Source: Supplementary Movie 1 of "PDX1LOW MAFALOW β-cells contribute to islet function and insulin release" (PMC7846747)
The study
The authors change the proportions of β-cells with low or high levels of the transcription factors PDX1 and MAFA in isolated mouse and human islets, and test what this does to calcium signals, metabolism and insulin release.

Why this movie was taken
It is the control recording (called B-NORM) for comparison with islets given extra NEUROG3, PDX1 and MAFA by adenovirus. Control islets received an adenovirus carrying only a red fluorescent protein, PATagRFP. The movie shows one isolated, living mouse islet in 11 mM glucose, in greyscale and in a single panel. Brightness reports calcium inside the cells (brighter when calcium rises); the dye is probably Fluo8, but this is not stated for this movie. The paper gives 20 Hz for its fast recordings and 70 frames per second for playback. The file has 1500 frames but only about 500 distinct ones, so real time per frame is uncertain. No clock or scale bar is visible. The white spot at the right is not explained.

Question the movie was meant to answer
How does calcium change over time in the cells of a control islet in glucose, and how does activity in different cells compare?

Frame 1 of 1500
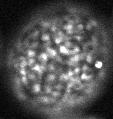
This is a living mouse islet, a rounded cluster of endocrine cells, mostly insulin-secreting β-cells with fewer α- and δ-cells that this dye cannot tell apart. In other work, β-cells take up and metabolise glucose, the rising ATP/ADP ratio closes K-ATP channels, and the membrane depolarises. Voltage-gated calcium channels then open, and the calcium that enters triggers insulin granule release. Connexin-36 gap junctions pass current between β-cells, so their calcium usually rises and falls together, even though the cells differ in maturity, including in PDX1 and MAFA levels. At 11 mM glucose, mouse islets are typically above threshold and oscillate. The control virus leaves the natural mix of maturity in place, so this islet shows the baseline coordination against which added NEUROG3, PDX1 and MAFA will be judged.

At this moment the dye signal is uneven: scattered cells and small groups shine strongly while their neighbours stay dim. That could mean some cells have higher calcium, but dye loading, depth in the islet and overlapping cells would look the same, so one frame cannot say who is active. Only changes over time will. The saturated spot at the islet edge is unexplained; it might be a dying, calcium-overloaded cell.

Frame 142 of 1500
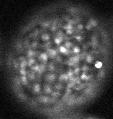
Calcium is probably falling across much of the islet, as at the end of a shared β-cell calcium pulse. Cells in the central and left parts dim in place, gradually at first and more clearly just before this frame, while several cells on the opposite side lose less. In other work, K-ATP and other potassium currents repolarise β-cells, voltage-gated calcium channels close, and pumps clear calcium into the ER and out of the cell. Gap junctions would spread that repolarisation, which may be why separate cells decline together. Bleaching or focus drift could add to the dimming, and the saturated spot cannot rule them out because clipping would hide a modest loss.

One cell just beside the brightest central cell does the opposite, brightening late as its neighbours fade. Uniform bleaching cannot explain that. It may be a weakly coupled β-cell, or an α- or δ-cell on its own rhythm. Coordination here is therefore broad but incomplete.

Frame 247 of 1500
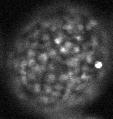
Calcium is still falling in the coupled cells, with no new shared pulse: the left side, the lower-right chain and the isolated upper-left cell all dim slowly. A steady slide fits calcium clearance after β-cells repolarise, but it also fits bleaching, so the end of a shared pulse proposed earlier remains unproven.

Several small cells do not slide. The cell on the right of the central cluster, which had just brightened, falls back, so that rise was a transient. Meanwhile a small cell near the lower-left edge, another left of the central cluster and one below it brighten for roughly ten to twenty distinct images and then fade. Bleaching cannot produce these rises, and the cells stay in place. They may be non-β-cells, or β-cells with weak coupling, that become active as the main population quietens; the dye cannot identify them.

The brightest central cell drops late, but much of it is clipped at first, so its early loss may be hidden. Its upper-left neighbour stays nearly unchanged and now rivals it. The signal cannot link any of these differences to PDX1 or MAFA levels.

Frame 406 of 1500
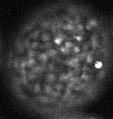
The coupled cells show no new shared calcium pulse. Calcium probably continues to sink slowly in them: the left side, the lower side and the left-central cell fade gradually, which still fits either calcium clearance or bleaching. The central cell that was brightest keeps falling, most quickly at first, while its upper-left neighbour holds its signal and is now clearly the brightest.

The main activity is in single cells. The small cell above and to the right of the central cluster rises by nearly half within a few distinct images early on, fades, repeats this twice more weakly, and is climbing again at the end. A small cell near the top of the islet also has its own rise and fall. Neighbours do not follow, so these are probably local calcium transients in weakly coupled β-cells or non-β-cells, and bleaching cannot explain them.

If acquisition was 20 Hz, this interval lasts only a few seconds, so a missing shared pulse does not mean the β-cells are silent or uncoupled.

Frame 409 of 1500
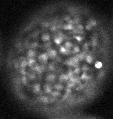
Calcium now rises together across much of the islet, as when β-cells depolarise together and their voltage-gated channels open. Cells along the left and lower sides, the lower-right chain and the patch right of centre brighten in place. The central cell that had been falling regains about two thirds of its lost signal, and the isolated upper-left cell re-emerges. Bleached dye would not recover like this, so bleaching alone becomes a weaker explanation for the earlier fading.

The response is uneven: the upper-left central cell, the cell on the right of its cluster and the cells near the upper-right edge hardly change. Because they stay level while others jump, the step is a cell response and not a change in the whole image. They may be near a calcium plateau, weakly coupled, or not β-cells.

The step takes about one distinct image, 50 ms at 20 Hz. In other islets calcium waves travel at 20–200 µm/s and regions can lag by up to 1–2 s (PMC3554663), so either coupling here is unusually tight or more real time passes between images. A leading cell cannot be named from one step.

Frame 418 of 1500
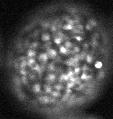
Calcium keeps climbing across much of the islet, which is what coupled β-cells would do as they depolarise together and their voltage-gated channels stay open. The rise builds over several successive images and is steepest in a chain of adjoining cells in the lower right half, while cells along the left and lower sides and the previously fading central cell also gain.

Distant groups brighten almost together: most reach half of their rise within one or two distinct images of each other, with part of the left edge last. Gap-junction current could recruit them this quickly, but the sampling is too coarse to follow a wave, and slower calcium filling would also make a cell look late.

Participation remains uneven. The upper-left central cell, the cell on the right of its cluster and the cells near the upper-right edge change little, while the diffuse patch right of centre joins with a smaller gain. The weak responders may already be at a plateau, be weakly coupled, or not be β-cells. No fall has followed yet, so a complete pulse is still unproven.

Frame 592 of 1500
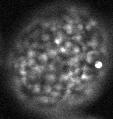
The islet has now passed through a plateau and is about halfway down from a shared calcium pulse, which supports the coupled β-cell activity that was unproven at the last note. The chain in the lower right half, the left side and the bright central cell gain a little more, hold high, then decline, slowly at first, steeply about 47 distinct images after onset, and then more gently. Cells along the lower side fade first. Repolarisation probably closes the voltage-gated channels while pumps clear calcium. Bleaching alone would not explain a rise, plateau and fall. At 20 Hz the pulse lasts about 3 s, within the 2–15 s of fast, electrically driven oscillations in other islets (PMC8021717), but the timing is uncertain.

A few small cells do the opposite. As the others fall, the cell on the right of the central cluster brightens briefly, as it did in the opening decline, and so do a cell near the top of the islet and one toward the right edge. They are quiet during the plateau, so their calcium rises when the β-cells repolarise. They may be non-β-cells released from inhibition, or differently coupled β-cells. The upper-left central cell stays bright throughout.

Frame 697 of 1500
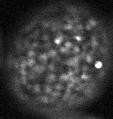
The islet is still coming down from its shared pulse and shows no second one. The formerly bright central cell loses most of its signal early and then levels toward its neighbours, while cells along the left and lower sides and in the lower-right chain fade more gradually. With the voltage-gated channels probably mostly closed, pumps and ER uptake would be clearing the remaining calcium, though bleaching could add to the slow part. The small cells that had brightened as the others fell also drop back, so their activity was a brief burst and not a lasting switch.

Against this decline, one small cell above and to the right of the central cluster wavers, then brightens sharply at the end, becoming one of the brightest in the islet, as it did once after the opening decline. Its neighbours do not follow, so nothing visible spreads from it, as a well-coupled β-cell might be expected to do. It may be an α- or δ-cell, or a β-cell releasing ER calcium locally. The upper-left central cell again stays bright, so it hardly follows the shared fall, although part of it is clipped and a small change could be hidden.

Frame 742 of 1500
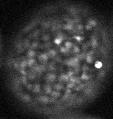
The islet is in a quiet stretch after its shared pulse: cells along the left side, the lower-right chain and the central cluster change little beyond flicker. The earlier decline has largely levelled off, so calcium entry and removal are probably near balance, with most voltage-gated channels closed. No second shared pulse begins.

The small cell above and to the right of the central cluster, which had just brightened alone, loses part of its signal over roughly ten distinct images, about half a second if sampled at 20 Hz, and then regains more than half of that loss. Its fall and renewed rise, without change in its neighbours, make repeated calcium transients within that cell more likely than a focus shift. Pumps and ER uptake would be clearing the calcium between them.

A cell at the lower-left rim also switches up on its own, within about four distinct images, and then stays bright. Its sustained signal suggests prolonged calcium entry or slow clearance in that one cell. The upper-left central cell stays steadily bright, so these exceptions to the shared rhythm probably have different causes.

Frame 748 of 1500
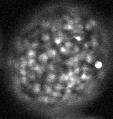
A second shared calcium rise begins, ending the quiet stretch and suggesting that the islet fires repeated pulses. The left-side cells, the lower-right chain and the central cell that had lost most of its signal brighten in place, modestly at first and then more strongly, and the isolated upper-left cell re-emerges. Coupled β-cells have probably depolarised together, reopening voltage-gated calcium channels.

Largely the same cells join as last time, while the steady upper-left central cell, two of its neighbours and the upper-right cells again gain little or nothing. This repeat suggests that participation is a lasting property of each cell, such as coupling, cell type or dye content, rather than chance. The small cell that fired alone also brightens slightly, so it may not be fully independent.

The onsets lie about 110 distinct images apart, 5–6 s if sampled at 20 Hz, which would suit fast electrical bursting. Distant groups rise within about two images, too few to identify a leading cell.

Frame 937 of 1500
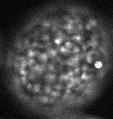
The islet passes through its second shared calcium pulse, so repeated, coordinated firing is now well supported. Calcium climbs further in the left-side cells, the lower-right chain and the recovering central cell, plateaus, then declines slowly and, about 50 distinct images after onset, more steeply. As before, voltage-gated channels probably stay active through the plateau, then close on repolarisation while pumps and ER uptake clear calcium. The shape and timing repeat the first pulse, so the coupled β-cells seem to follow a reproducible burst cycle. A few cells at the upper-left edge join more strongly than before, through recruitment or a slight focus change.

The decay is again uneven: the lower side and parts of the lower-right chain fade while the central cell holds high, perhaps because it clears calcium more slowly or its signal is clipped.

The small out-of-phase cells repeat too. The cell on the right of the central cluster is flat through the plateau, then flares about 60 images after onset, as in the first pulse, with cells below the cluster and toward the right edge. The repeat ties their activity to β-cell repolarisation. By contrast, the small cell above right of the cluster wavers several times within this one pulse, and a lower-left cell brightens more than once; both keep rhythms of their own.

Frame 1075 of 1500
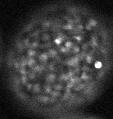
The islet runs down from its second shared pulse into another quiet stretch, with no third pulse yet. The central cell loses signal quickest early on, then levels near its neighbours, while the left-side cells and the lower-right chain fade more gradually, as after the first pulse. Voltage-gated channels are probably mostly closed, with pumps and ER uptake clearing the remaining calcium. Because the central cell held high and then fell fast, slow clearance is a weak explanation for its late start; later repolarisation or clipping fits better.

The out-of-phase cells finish their flare early in this decline: a small cell near the top of the islet, which also flared as the first pulse fell, and one toward the upper right brighten and then fade. The lower-left cell dims and then brightens again late in the quiet stretch, at no fixed phase of the shared rhythm. The steady upper-left central cell, and to a lesser degree its right-hand neighbour, keep their signal.

The earlier onsets were about 110 distinct images apart. About that many have now passed since the second, so the quiet still fits the burst cycle, and a shared rise soon would support a regular rhythm.

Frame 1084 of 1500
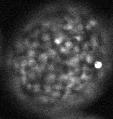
A third shared calcium rise is probably beginning, about when the burst cycle predicted. After little change early on, the central cell that fades between pulses, the isolated upper-left cell and the elongated cell beside the saturated spot gain most, the lower-right chain gains modestly, and the left-central cells and left edge have hardly started. These are largely participants in both earlier pulses, so the coupled β-cells have probably depolarised together again and reopened their voltage-gated channels.

The onset comes about 112 distinct images after the second, nearly the same spacing as before (5–6 s if sampled at 20 Hz). Such regularity suggests a pacemaking feedback, perhaps slow potassium currents or calcium handling that build up and reset with each burst, though calcium alone cannot identify it.

This image happens to catch the rise near its start, so it hints at an order of recruitment, with central and right-hand cells ahead of the left edge. One image cannot prove a leader, and a continued climb is needed to confirm the pulse. The steady upper-left central cell, the upper-right cells and the cell on the right of the central cluster barely respond.

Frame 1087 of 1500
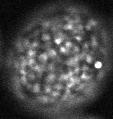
The third shared calcium rise is now confirmed: the signal keeps climbing in the same coupled cells, so β-cells are probably still depolarised, with calcium entering through open voltage-gated channels faster than pumps remove it. The left-side cells, two rounded cells left of centre, the lower-right chain, the central cell that fades between pulses and the isolated upper-left cell all brighten in place. The gain comes within about one distinct image, so the true steepness of the rise is not resolved.

The left-side and left-central cells make most of their start here, after the central, isolated upper-left and right-hand cells had already begun. Depolarisation could be spreading toward the left side through gap junctions within about one image, but slower calcium filling in those cells would look the same, so no leader is established.

The steady upper-left central cell and the upper-right edge cell hardly change. Three pulses with largely the same participants strengthen the view that responsiveness is a stable cell property, though its link to maturity remains untested here.

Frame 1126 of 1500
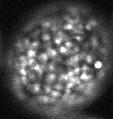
The coupled β-cells drive their third shared pulse up to a plateau, so calcium entry probably still outpaces pumping at first and then approaches balance with it. Most of the climb is over within about five or six distinct images, some 0.3 s if sampled at 20 Hz. The lower-right chain gains most of its signal in that time and then largely holds. The bright cell just to its right and several left-side cells continue upward more gradually, and the central cell that fades between pulses regains enough signal to exceed its steady upper-left neighbour.

The chain levels off first, but that does not make it the leader: cells depolarised together could still fill at different rates, through differences in channel number or ER uptake.

A group at the upper-left edge now brightens more strongly than in either earlier pulse. That could be recruitment of extra β-cells into the shared rhythm, or a slow focus change, since these cells also rest slightly brighter than before. The steady upper-left central cell and the upper-right cells again gain little. No decline has begun.

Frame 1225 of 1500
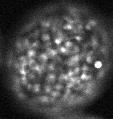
The coupled β-cells end their third plateau and begin to repolarise, so voltage-gated calcium entry probably falls below pumping and ER uptake. A few cells along the lower side dim early and the lower-right chain softens gradually, while the left-side cells hold longer and drop mostly near the end. The central cell that joins each pulse also shrinks back late, and its steady upper-left neighbour again rivals it.

The fall starts unevenly, as in the second pulse, when the chain also faded before the central cell. This repeat suggests that cells differ consistently in repolarisation or calcium clearance. Clipping could delay visible fading in the brightest cells, but dimmer, unclipped cells on the lower and left sides differ in the same order.

About 46 distinct images have passed since onset, some 2.3 s if sampled at 20 Hz, and the steep fall is starting at the same delay as in the earlier pulses. The small cell near the lower-left edge brightens while the plateau still holds, wavers and fades partly, so it is active itself and is not merely uncovered by fading neighbours.

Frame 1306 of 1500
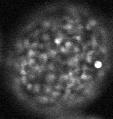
The coupled β-cells come down from their third shared pulse, so repolarisation has probably closed most voltage-gated channels while pumps and ER uptake clear the calcium. The central cell that joins each pulse loses most of its signal in the first half of the interval and then levels off, while the left-side cells, the lower-right chain and the isolated upper-left cell fade more gradually, as after the earlier pulses.

The out-of-phase cells fire again. The cell on the right of the central cluster brightens and fades within about a second if sampled at 20 Hz, some 55 distinct images after onset, against nearly 60 in the first two pulses. Small cells below and left of the cluster, near the top of the islet and toward the right edge follow within about fifteen images. Because the same cells flare at the same phase of all three pulses, they are locked to the β-cell rhythm and not simply uncoupled. They may be inhibited while β-cells are active and released on repolarisation. In other work δ-cells are electrically excited with β-cells and inhibit α-cells (PMC5767697), so a prompt δ-cell response would not explain a rise after the fall; their identity stays open.

The lower-left cell brightens at the start and then wavers. The steady upper-left central cell stays bright.

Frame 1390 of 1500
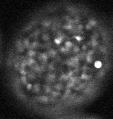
The coupled β-cells are settling into the quiet stretch after their third pulse, with calcium probably nearing balance between residual entry and removal by pumps and ER uptake. The left-side cells and lower-right chain fade only slightly, and the small out-of-phase cells have gone quiet.

Against this calm, two cells act alone. The lower-left cell brightens to its highest level yet, then loses a little just before this frame. The small cell above and to the right of the central cluster brightens, wavers, dips, then rises sharply to rival the steady upper-left central cell. Neighbours do not follow, so both calcium rises appear confined to single cells. The second is probably the cell that fired alone after the first pulse, at a similar delay from pulse onset. Only a weak climb was seen late in the second cycle, so the timing may be chance. Repetition does favour intrinsic activity in weakly coupled β-cells or non-β-cells over a focus shift.

About 102 distinct images have passed since the third onset, so the absence of a fourth pulse still fits the roughly 110-image cycle.

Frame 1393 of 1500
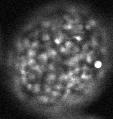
The coupled β-cells have probably begun a fourth shared depolarisation, reopening voltage-gated channels and ending the quiet stretch. The left-side and left-central cells, the lower-right chain, the central cell that joins each pulse and the isolated upper-left cell all brighten in place. These are largely the previous participants, again supporting responsiveness as a stable cell property.

The onset comes about 102 distinct images after the third, sooner than the earlier spacings of about 112, so the burst cycle is regular but not clock-like. The rise takes about one distinct image, so it shows no leader and needs a continued climb to confirm it.

The steady upper-left central cell gains only slightly, and the lower-left cell, which had been dimming, does not join, which fits a rhythm of its own. The small cell that had just fired alone stays bright without gaining. It also fired shortly before the second pulse, but only a weak climb preceded the third, and it fires at other times too, so it is unlikely to be a required trigger.

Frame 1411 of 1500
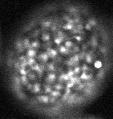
The fourth shared depolarisation is now confirmed: calcium keeps climbing over several distinct images in the coupled β-cells, so entry through voltage-gated channels probably outpaces pumping and ER uptake at first, then approaches balance. The lower-right chain gains most of its signal within about two images, roughly 0.1 s if sampled at 20 Hz, and then holds. The rounded cell left of it, the left-side cells and the central cell that joins each pulse also gain mainly early, and that central cell now rivals its steady upper-left neighbour, which does not gain. The chain levels off early as in the third pulse, but with everyone rising nearly together it cannot be called the leader.

Two cells go the other way. The small cell that had just fired alone shrinks back with some flicker, and the lagging lower-left cell fades well below its earlier level. Their calcium probably falls while the β-cells' rises, which suits weakly coupled or non-β-cells better than bleaching.

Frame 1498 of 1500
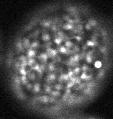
The coupled β-cells hold their fourth plateau to the end of the movie, so calcium entry and removal are probably near balance across most of the islet. The sag is local: cells along the lower side and the lower part of the lower-right chain lose some signal, while the left-side cells, the central cell that joins each pulse and the patch right of centre stay level or gain slightly. The lower-side cells also dimmed first in the earlier pulses, which suggests consistent differences in repolarisation, channel inactivation or clearance. They peaked early in the plateau and are mostly not clipped, so saturation does not explain their early fade. Only about 35 distinct images have passed since onset, roughly 1.8 s if sampled at 20 Hz, so the movie ends before the steep fall expected near 47.

Near the end, the cell on the right, above the elongated cell beside the saturated spot, brightens in two abrupt steps about eight distinct images apart, each within a single image. Its neighbours do not follow. This is probably the cell that flared weakly as each earlier pulse fell, now firing strongly during a plateau, so its link to β-cell repolarisation is not strict. The control islet thus combines a repeating shared rhythm with a few cells on other phases or rhythms; their maturity remains unknown.

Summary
In β-cells, glucose metabolism closes K-ATP channels, and the depolarisation opens voltage-gated calcium channels; connexin-36 gap junctions share the current. This is known from other work. The control islet behaved as such a coupled system at 11 mM glucose. Its calcium fell during the opening with the same shape as the later declines, probably the end of an earlier pulse, then rose together in most cells at about frames 409, 746, 1086 and 1392. The first three pulses rose within a few images, held a plateau, fell steeply 47–50 distinct images after onset and then ran down slowly; widths at half height were about 65, 70 and 52 distinct images (roughly 2.6–3.5 s if sampled at 20 Hz). The fourth was still on its plateau when the movie ended. Onsets were 112, 113 and 102 distinct images apart (5–6 s on the same assumption). This suits fast electrical bursting, which lasts about 2–15 s in other islets (PMC8021717). Largely the same cells joined each time, and some at the upper-left edge joined more strongly later. Between pulses, pumps and ER uptake probably cleared calcium. A few small cells fired as the others fell, and others kept rhythms of their own.

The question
The movie answers much of it. Calcium in this control islet oscillates in repeated pulses shared by widely separated cells: compare the quiet stretches (frames 742, 1075, 1390) with the raised states (418, 1126, 1411). The pattern of which cells gain most is nearly the same in all four pulses. Activity is not uniform: the upper-left central cell changes only slightly, and a small cell nearby brightens alone several times (for example 258, 697 and 1390). Cells reach half of their rise within about one or two distinct images of each other. Their order repeats moderately, with part of the left edge late, but the sampling is too coarse to name a leader or measure a wave, and slow filling would look similar. Raw brightness also mixes calcium with dye loading and depth. Cell type, maturity and the effect of added NEUROG3, PDX1 and MAFA cannot be judged from this single islet.

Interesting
First, some small cells fire out of phase. The cell on the right of the central cluster flares as the islet falls in the opening decline and in all three complete pulses (near frames 145, 585, 924 and 1252), and small cells at the top, below and left of the cluster and toward the right edge flare at about the same phase after each complete pulse. They could be α-cells or other non-β-cells released from inhibition, or differently coupled β-cells. I am confident of the timing, not of the cause. Recording followed by hormone staining, with somatostatin-receptor block, would test it.

Second, decay order may be a cell property. Lower-side cells and parts of the lower-right chain fade before the left side and the central joining cell in pulse after pulse. Unclipped cells show this too, so dye saturation is unlikely to be the whole cause. Confidence is moderate. Ratiometric imaging with voltage recording, then SERCA block, would separate repolarisation from clearance.

Third, a lower-left cell brightens repeatedly and more strongly as the movie goes on (near frames 184, 880, 1060, 1237 and 1381), at no fixed phase of the shared pulse, so it is better called independent than lagging. Other transients (258, 697, 1390, 1498) also did not spread to neighbours. Weak coupling, another cell type or ER release are possible; gap-junction dye transfer, calcium-channel or ER-release blockers, and staining for hormones, PDX1 and MAFA would separate these.

